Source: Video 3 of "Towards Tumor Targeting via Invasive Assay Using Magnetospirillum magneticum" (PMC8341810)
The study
The authors co-incubate Chinese hamster ovary (CHO) cells with the magnetotactic bacterium Magnetospirillum magneticum AMB-1, which carries chains of magnetite crystals (magnetosomes), and test how the two associate and whether magnetic fields can be used to control them.

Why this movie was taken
It tests directional control of co-incubated CHO cells with small solenoid coils (about 3 mm wide, 7 mm apart) in a petri dish, switched by a programmable chip. Inverted phase contrast microscope, 40x; single view, no fluorescent markers. The field lies between coil C (left) and coil B (right). By the legend, all coils are off at 0 s, C is switched on at 10 s, B is also on from 50 s, and C is off at 80 s (the main text names coil B at 10 s, so the labels conflict). No clock or scale bar is seen in the frames supplied; co-incubation time and frame interval are not stated for this movie.

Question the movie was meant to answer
Does the motion of the co-incubated cells change when the coils are switched, and if so, in which direction?

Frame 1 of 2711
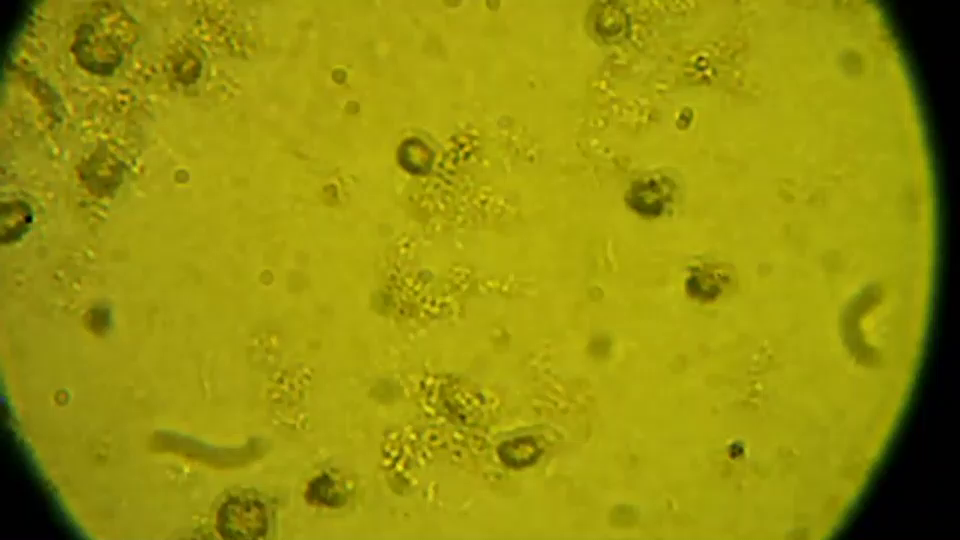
This is a mixed population of CHO cells and the magnetotactic bacterium AMB-1. Each bacterium normally builds a chain of membrane-bound magnetite crystals that acts as a compass needle: a uniform field turns the cell, flagella at its poles supply the swimming, and only a field gradient pulls on the chain itself. CHO cells have no magnetic organelle, so any response to the coils must come from bacteria bound to them or taken up. A coil's field falls off with distance, so a cell with enough magnetite could be drawn toward the energised side, or be carried by attached swimmers; the experiment asks whether either shows as directed motion.

By the legend all coils are off now, making this the baseline. Most CHO cells are compact and rounded, some with dark, lumpy contents or rims, so they are probably loosely attached or suspended, and freer to move than spread cells. Between them lie patches of fine granules, which could be bacterial aggregates, granular cytoplasm of thinly spread cells or remnants of lysed ones. Single AMB-1 cells cannot be identified securely at this resolution, and phase contrast alone cannot show which CHO cells carry magnetite. One frame also cannot reveal drift, so motion before switching is the essential control.

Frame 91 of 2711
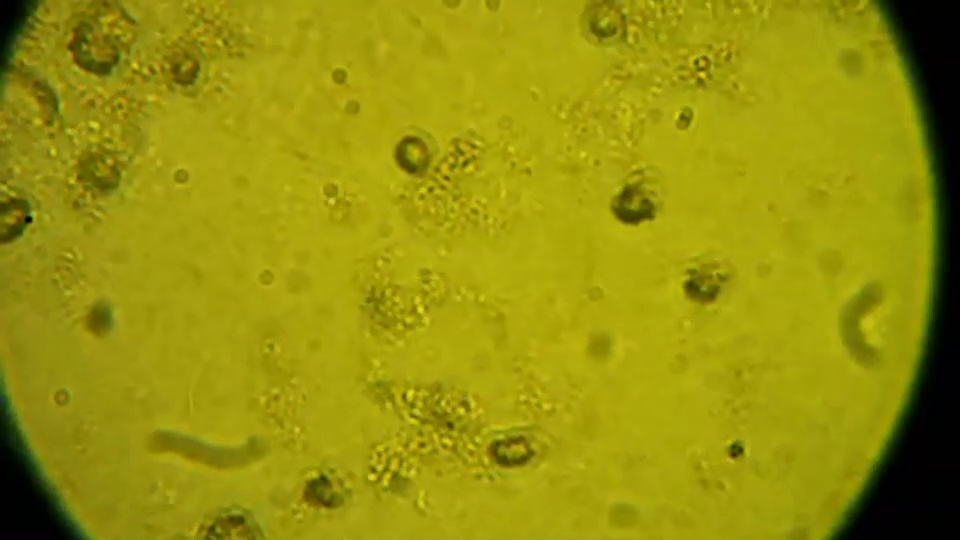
With the coils probably still off, the CHO cells and granular patches are already creeping toward the coil C side, so the baseline is not still. If the 2711 frames span the switching schedule at an even rate, this interval covers only the first few seconds. One dark, lumpy CHO cell right of centre slides steadily that way, two rounded cells near the bottom shift less, and several others barely move. The central and lower granular patches travel farthest.

Weak flow or convection in the dish could explain this shared direction, with speed set by height above the bottom and by adhesion. Marks fixed in the view, probably dirt on the optics, cannot exclude stage drift, but uneven displacement means stage drift cannot explain everything. On the C side a faint rod, about a third to half a CHO cell long and so of AMB-1 size, glides the same way and down the field, covering roughly half a CHO diameter in 3 s with its long axis across the coil axis. It is probably carried rather than swimming, as AMB-1 elsewhere swims at about 44 µm/s (PMC11293504). The patches' mobility favours loose aggregates or debris over anchored cytoplasm. Any later pull toward C must exceed this drift.

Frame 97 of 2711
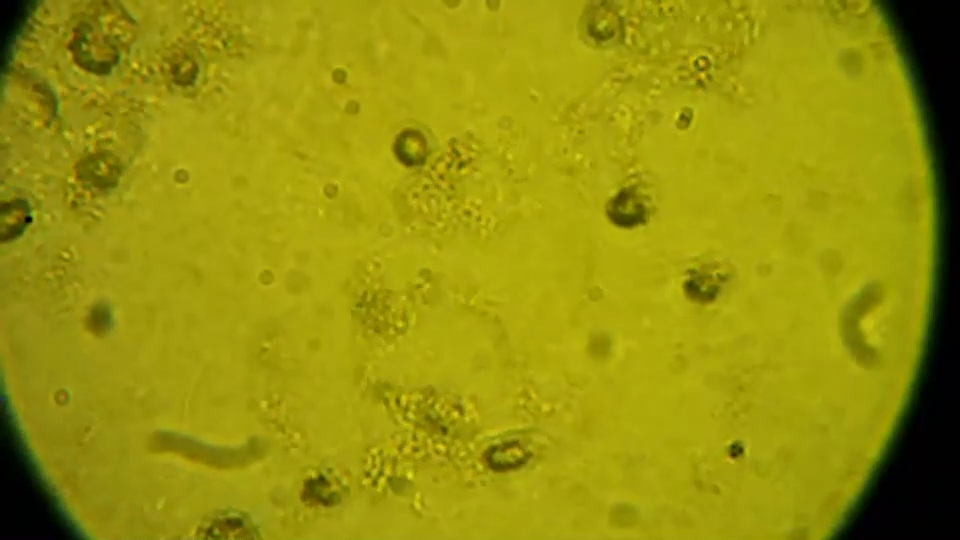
The CHO cells and granular patches appear to lurch, but they are probably just drifting on while the recording skips about a second. The dark, lumpy cell and the oval cell near the bottom step toward coil C and slightly down the field, the loose central patch goes farther, and the lumpy cell further right hardly moves. The rounded cell above the centre instead steps up the field and changes focus, as do some granules.

A brief push of medium, or a pull from a coil, should carry loose bodies one way. Here each body steps along the heading it already had, by an amount matching roughly a second of its own drift, and the drift runs at an ordinary pace just before and just after. Missing frames explain that better than a jolt. So this step says nothing about forces on the cells, and timing from frame numbers may fall short of real time. No cell visibly changes structure.

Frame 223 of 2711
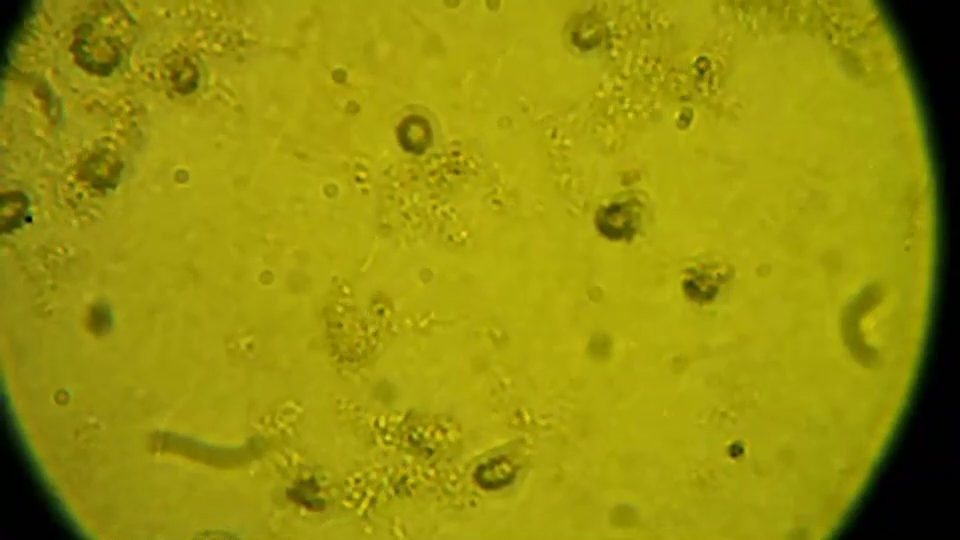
The CHO cells and granular material are still being carried toward coil C and down the field, probably before any coil is on if the frames are evenly spaced. The oval cell near the bottom and the dark, lumpy cell right of centre move mainly in the first half, then nearly stall. The rounded cell above the centre again goes the opposite way, up the field, while the lumpy cell further right stays almost fixed. Neighbours diverging like this fit weak, uneven flow acting on cells with different heights and adhesion better than a common magnetic pull.

The central patch travels farther, without stalling, and loosens. A thin arc of granules beside it first sharpens, then breaks up, suggesting a weakly joined aggregate or cell remnant, though shifting focus contributes. The oval cell's tapered extension hints at partial attachment, which could be what brings it to a halt. This pre-switch drift, already biased toward C, complicates any later response.

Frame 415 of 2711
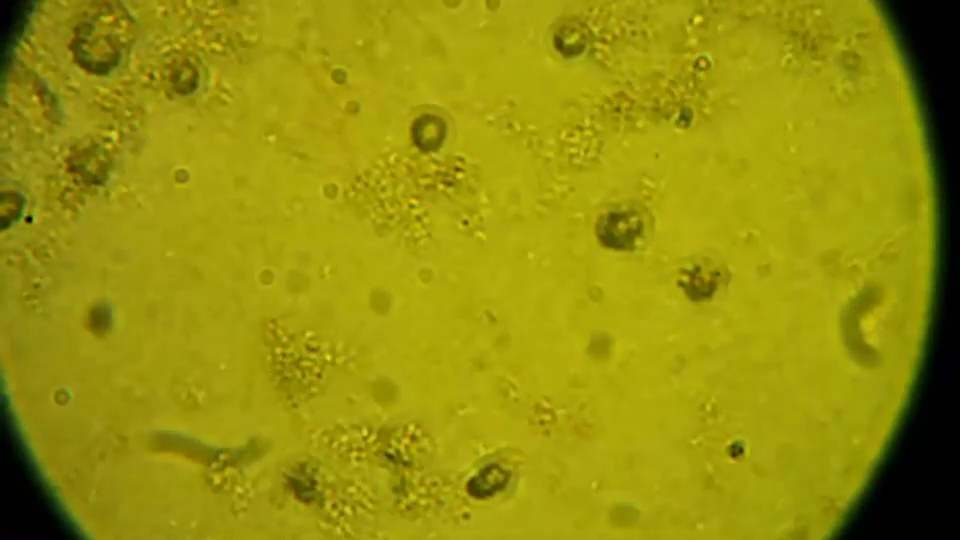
If frames are evenly spaced across the 90 s or so of the coil schedule, coil C switches on about midway through this interval, yet the CHO cells and granular patches largely continue their earlier drift. The central patch moves toward coil C and down the field, quickening modestly in the second half but without a clear jump near the expected switch. A magnetic pull may be too weak to separate from background flow, or the bodies here may carry little magnetite.

The responses also remain mixed. The oval cell near the bottom, which had stalled, starts creeping toward C only about 2 s after the expected switch, as does one granular cell near the C edge. The rounded cell above the centre shifts away from C early and then nearly stops, while the granules beside it move toward C. The dark, lumpy cell now slips mainly down the field, and its lumpy neighbour barely moves. Drag on differently attached bodies still fits best, although unequal magnetite loads could contribute.

The central patch becomes triangular but keeps its side strand, so it is more cohesive than my "loosens" implied. That suits a bacterial clump or cell remnant; phase contrast cannot distinguish them.

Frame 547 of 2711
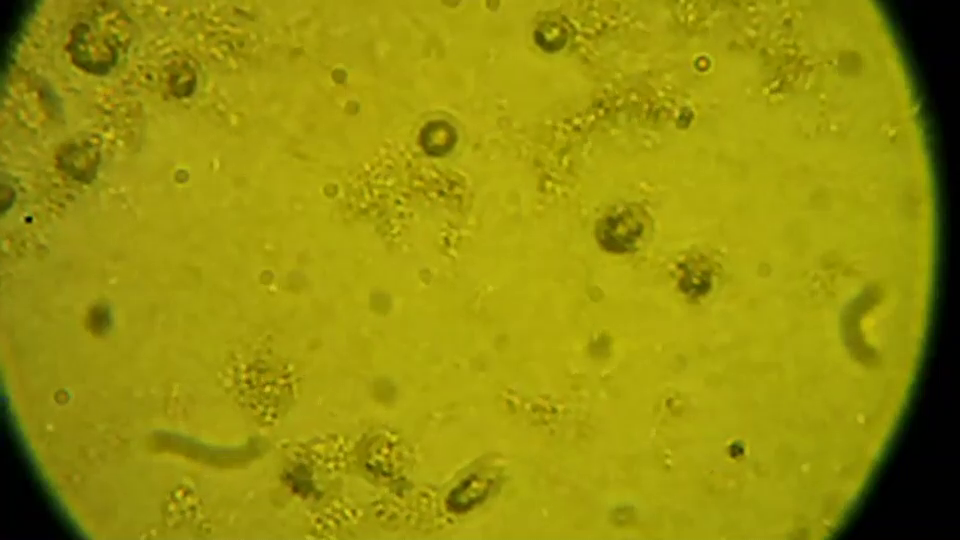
Coil C should now be on throughout if the frames are evenly spaced, but the CHO cells still show no common pull toward it. The central granular patch and a smaller one below it move nearly in parallel, toward C and down the field, yet the central patch slows by about half. The oval cell near the bottom and a granular cell near the C edge, both nearly still earlier, now move toward C at a pace like the patch's. The dark, lumpy cell right of centre stays put, and the rounded cell above the centre again edges away from C, then stops.

Cells that start toward C after the expected switch are what a pull would give. But a loose patch slowing, one cell fixed and another moving the wrong way in the same seconds fit uneven medium flow and changing adhesion better. A weak magnetic pull on strongly loaded bodies could be hidden within it.

The central patch rounds up from its triangular form, and a mass below it becomes a granular disc. Both could be CHO cells or remnants coming into focus, or deformable clumps turning in the flow. The lumpy neighbour, nearly still before, shifts slightly toward C and changes outline, probably by turning on a loose attachment.

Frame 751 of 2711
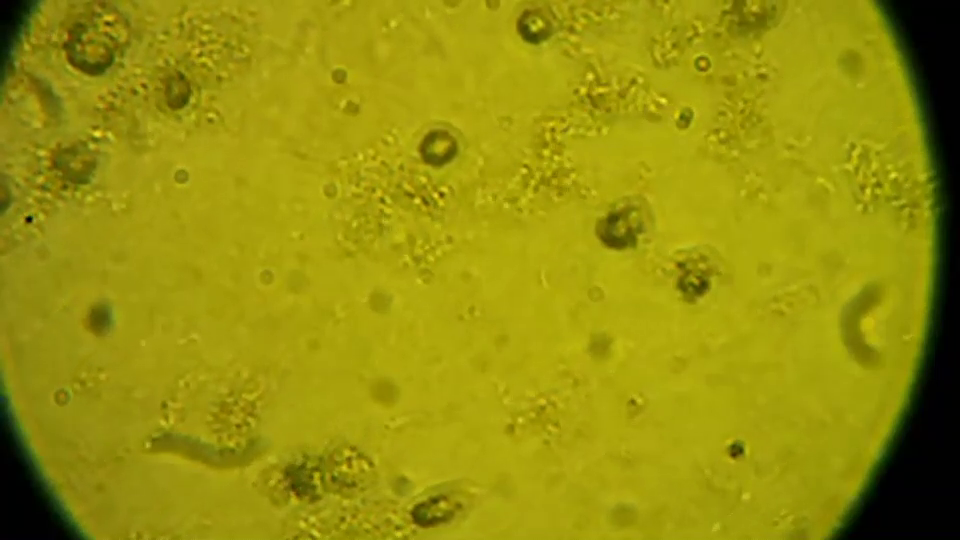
The medium still seems to carry the CHO cells and granular bodies while coil C is probably on. The oval cell near the bottom, a laggard before, now glides steadily toward C and slightly down the field, keeping pace with the granular patches. Fresh granular material also enters from the coil B side. Yet the two lumpy cells right of centre hardly move, and the rounded cell above the centre now drifts slightly down the field rather than away from C. Slow flow acting on bodies with different adhesion and height still fits best. A modest pull on magnetite-loaded bodies remains possible, but nothing separates it from the pre-switch drift.

The left granular patch loses its disc outline and fades at the edges, probably by deforming or leaving focus. Near the bottom, the other granular disc closes in on a nearly stationary dark body until they overlap; this may be passive drift past an adherent cell or optical mark, and overlap does not show binding. No recognisable AMB-1 cell is seen pulling any of these bodies.

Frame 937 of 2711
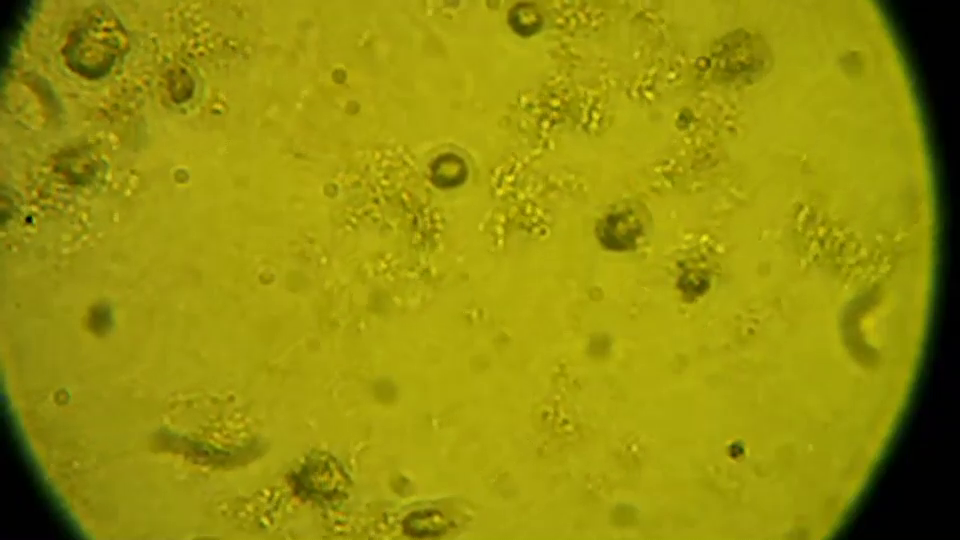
The medium still appears to carry loose bodies among the CHO cells, with coil C probably on throughout and no clear pull toward it. Granular patches above the centre and on the coil B side drift toward C and down the field, while a dark granular cell moves the same way into view at the top. Yet the rounded cell above the centre moves steadily down the field and slightly away from C, and the oval cell, which had kept pace with the patches, slows. Such divergence favours sheared flow and unequal adhesion over a common magnetic force.

A slender body near the centre, about two-fifths of a CHO cell long and so of AMB-1 size, glides toward C and down the field, faster than nearby cells, then fades. It starts with its long axis across the coil axis and turns to a diagonal over several seconds. A magnetosome chain in coil C's field should swing a bacterium into line with that field, so this is either not a magnetic AMB-1 or a sign that the field here is weak. Its slow, even glide suggests drift, not swimming.

The lower granular disc now lies over the dark body, so together they resemble one lumpy cell. Granules also crowd the stationary lumpy neighbour, so its earlier "turning" may have been overlap with passing material. Neither contact demonstrates binding or uptake.

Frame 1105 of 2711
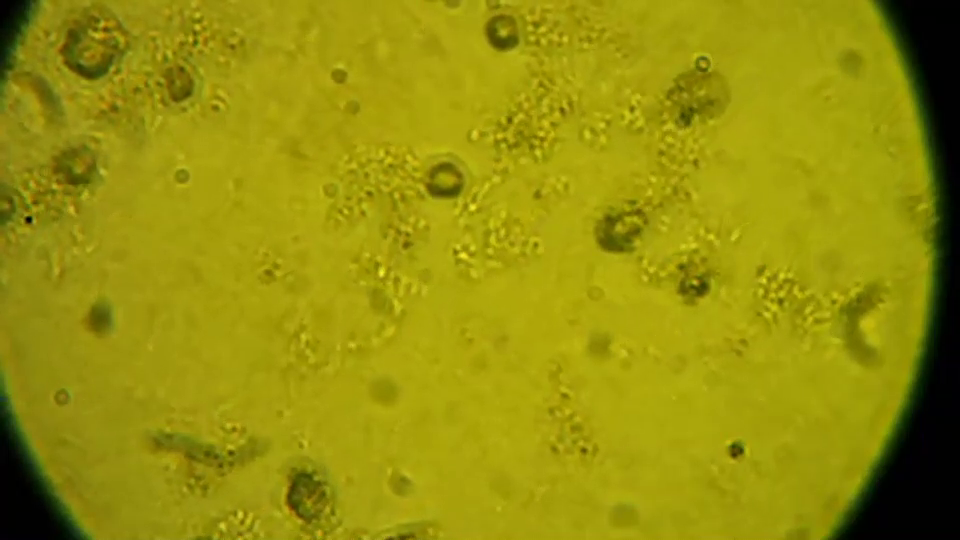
The medium still seems to carry the loose CHO cells and granular bodies, more coherently than before. If frames are evenly spaced, coil C stays on throughout, so no switch explains this. The rounded cell above the centre, which had been edging away from C, now creeps slightly toward it and down the field. The granular patch on the coil B side also moves more down the field than toward C, as if following a slowly turning flow rather than a pull from C.

A bacterium-sized bright body beside that patch glides the same way, but faster and steadily. It covers only about two CHO diameters in several seconds, far slower than AMB-1 usually swims (about 44 µm/s, PMC11293504), so passive drift is likelier.

The pale granular cell near the top slides off one fixed mark and onto another; its new dark "inclusion" is therefore overlap, not uptake. Granules shift around the lumpy neighbour while its dark core stays fixed, so that core is probably an adherent cell; it shifted toward C several seconds ago, which a mark on the optics cannot do.

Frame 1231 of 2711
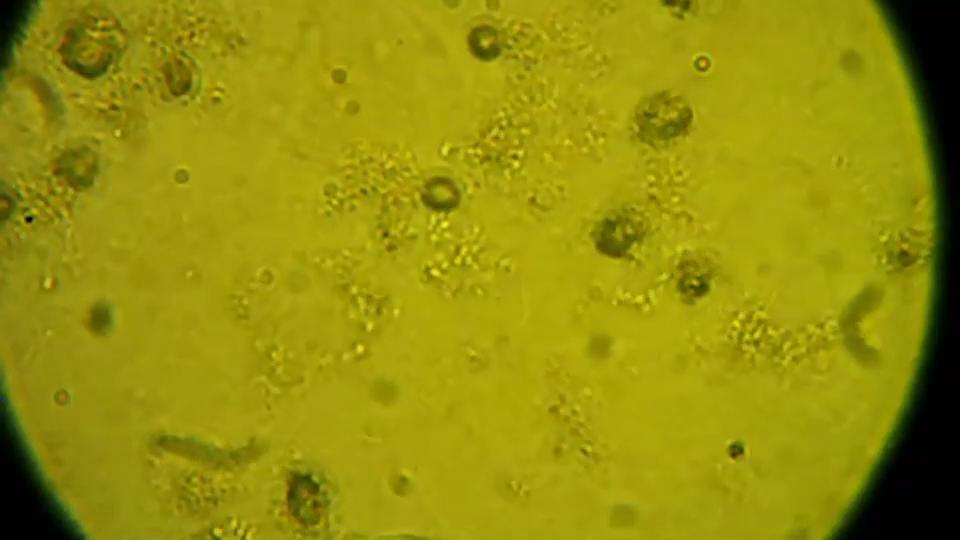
The CHO cells and granular bodies are still moving as if the medium carries them, along a path that curves across the field. A dark-cored granular body, probably a CHO cell with material around it, enters from the coil B edge and travels mainly down the field. The patch below it takes a similar course, while the central patch moves mostly toward C. If C is on throughout, as even frame spacing implies, one pull along the coil axis does not easily explain these different headings. The granular cells nearest C, where its gradient should be strongest, also barely move, although adhesion could hold them.

The pale granular cell near the top moves steadily toward C and down the field. Its dark "inclusion" shifts from its leading edge toward its trailing side, supporting passage over a fixed mark. The rounded cell above the centre now moves mainly down the field, and the oval cell near the bottom hardly advances, consistent with different heights or attachment. No bacterium is resolved towing a cell.

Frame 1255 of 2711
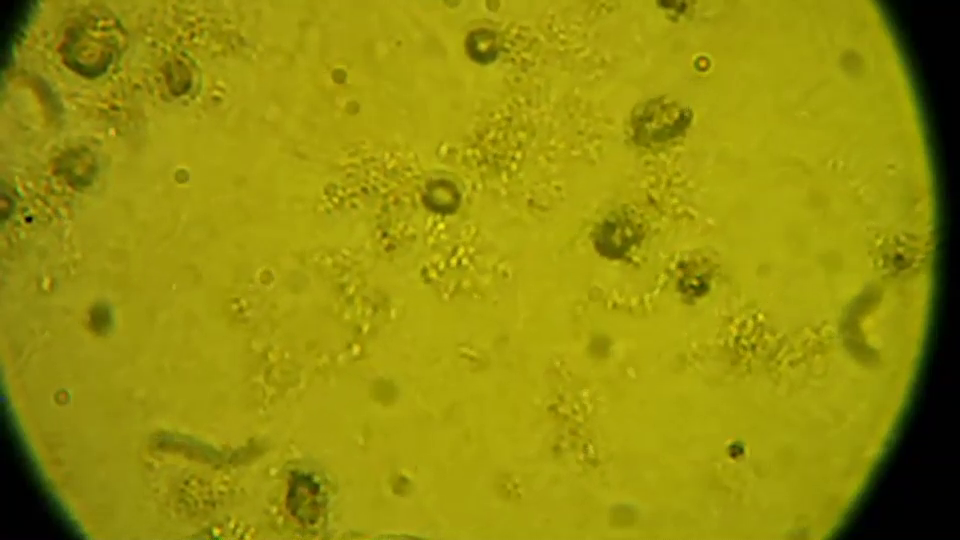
The medium probably still carries the CHO cells and granules slowly toward coil C and down the field, but in under a second of evenly timed recording they advance only a fraction of a cell diameter. Coil C should be on throughout, and no surge toward it appears.

The main change is in sharpness. Granules in the central patch and in the patch on the coil B side below the lumpy cells fade modestly, while the arc beside the lumpy neighbour hardly changes, the right-of-centre lumpy cell stays as crisp as before and fixed marks stay sharp. A small vertical movement of some material, or video compression softening fine moving texture, explains this better than the clumps dispersing or bacteria leaving them.

The granular cell near the top now looks longer, with a dark crescent on its coil B side. Its leading side advances while the crescent hardly moves, so this is probably focus plus overlap with a fixed mark, rather than magnetic stretching or magnetite gathering at one pole. The two lumpy cells' dark cores stay nearly fixed, consistent with adhesion.

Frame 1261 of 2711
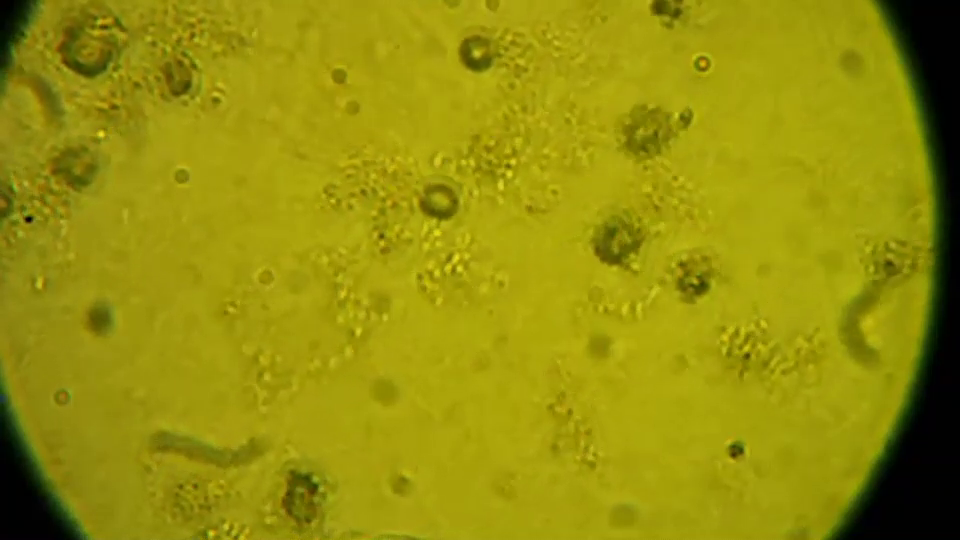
The loose CHO cells and granular bodies appear to lurch toward coil C and down the field, but probably the recording skips a little over a second while they drift on as before. The granular cell near the top shifts about a quarter of its diameter in a single step, the rounded cell above the centre moves less and mainly down the field, and the lumpy neighbour barely moves. Each step matches, in direction and in proportion, the drift that body had just before and has just after. A surge of medium, or a sudden pull from coil C, would not reproduce every body's own heading like this. So the step adds no evidence for a response to the coils, and it shows that frame numbers give only approximate times.

The granular cell now comes clear of the dark crescent, which stays in place as a separate small body. This strongly supports overlap with a fixed mark and weakens stretching or magnetite gathering at a pole.

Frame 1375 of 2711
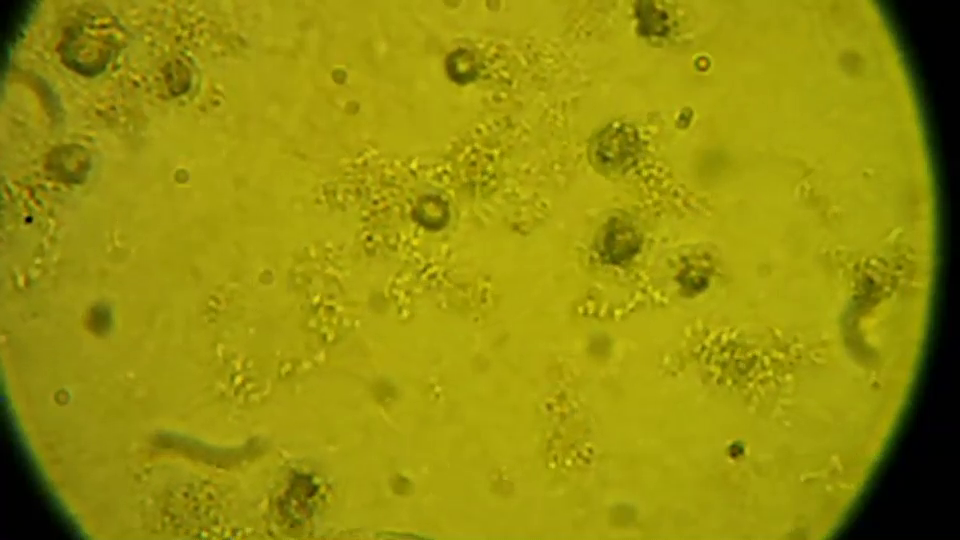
The medium still seems to carry the loose CHO cells toward coil C and down the field, at much the same steady pace as before the gap in the recording. The granular cell near the top advances about half its diameter in nearly 4 s of evenly timed recording, while the fixed dark crescent falls farther behind. The rounded cell above the centre and the one near the top edge drift the same way by less. The two lumpy cells keep their places, although granules around the right-of-centre one shift from its coil B side to its C side, as if passing a held body.

This wider agreement in heading leaves room for a small magnetic pull. However, C should already be on and B still off, so no switch explains it, and pre-switch drift had a similar direction.

The granular cell gains a clearer rim as granules trail on its coil B side. It outpaces most of them, so turning or refocus explains this better than bacteria towing it or shedding from it.

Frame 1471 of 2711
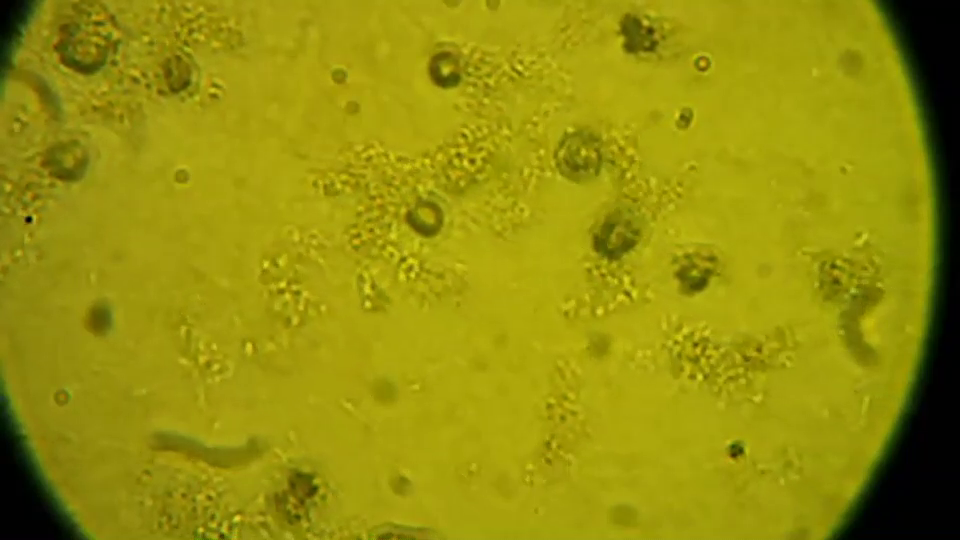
The medium still seems to carry the loose CHO cells and granules toward coil C, slightly faster than before. If frames are evenly spaced, this is the last few seconds before coil B joins C, so it sets the baseline: any pull by B should slow, stop or reverse this drift.

The granular cell right of centre, which earlier notes followed from near the top, advances by about two-thirds of its diameter; part of its last step is probably a short gap in the recording. The rounded cell above the centre shifts much less, and the lumpy cell below it stays put while granules slide past, consistent with attachment. Headings also split: the granular cell and the one at the top edge move partly down the field, but the granular patches nearest C drift slightly up it. Converging flow could cause this; so could a stronger pull toward C at some height in the field, but nothing separates the two.

The granular cell's rim becomes smoother and rounder as a gap opens behind it, so those trailing granules were probably never firmly bound. Slender, bacterium-sized bodies lie nearby, but none can be followed swimming.

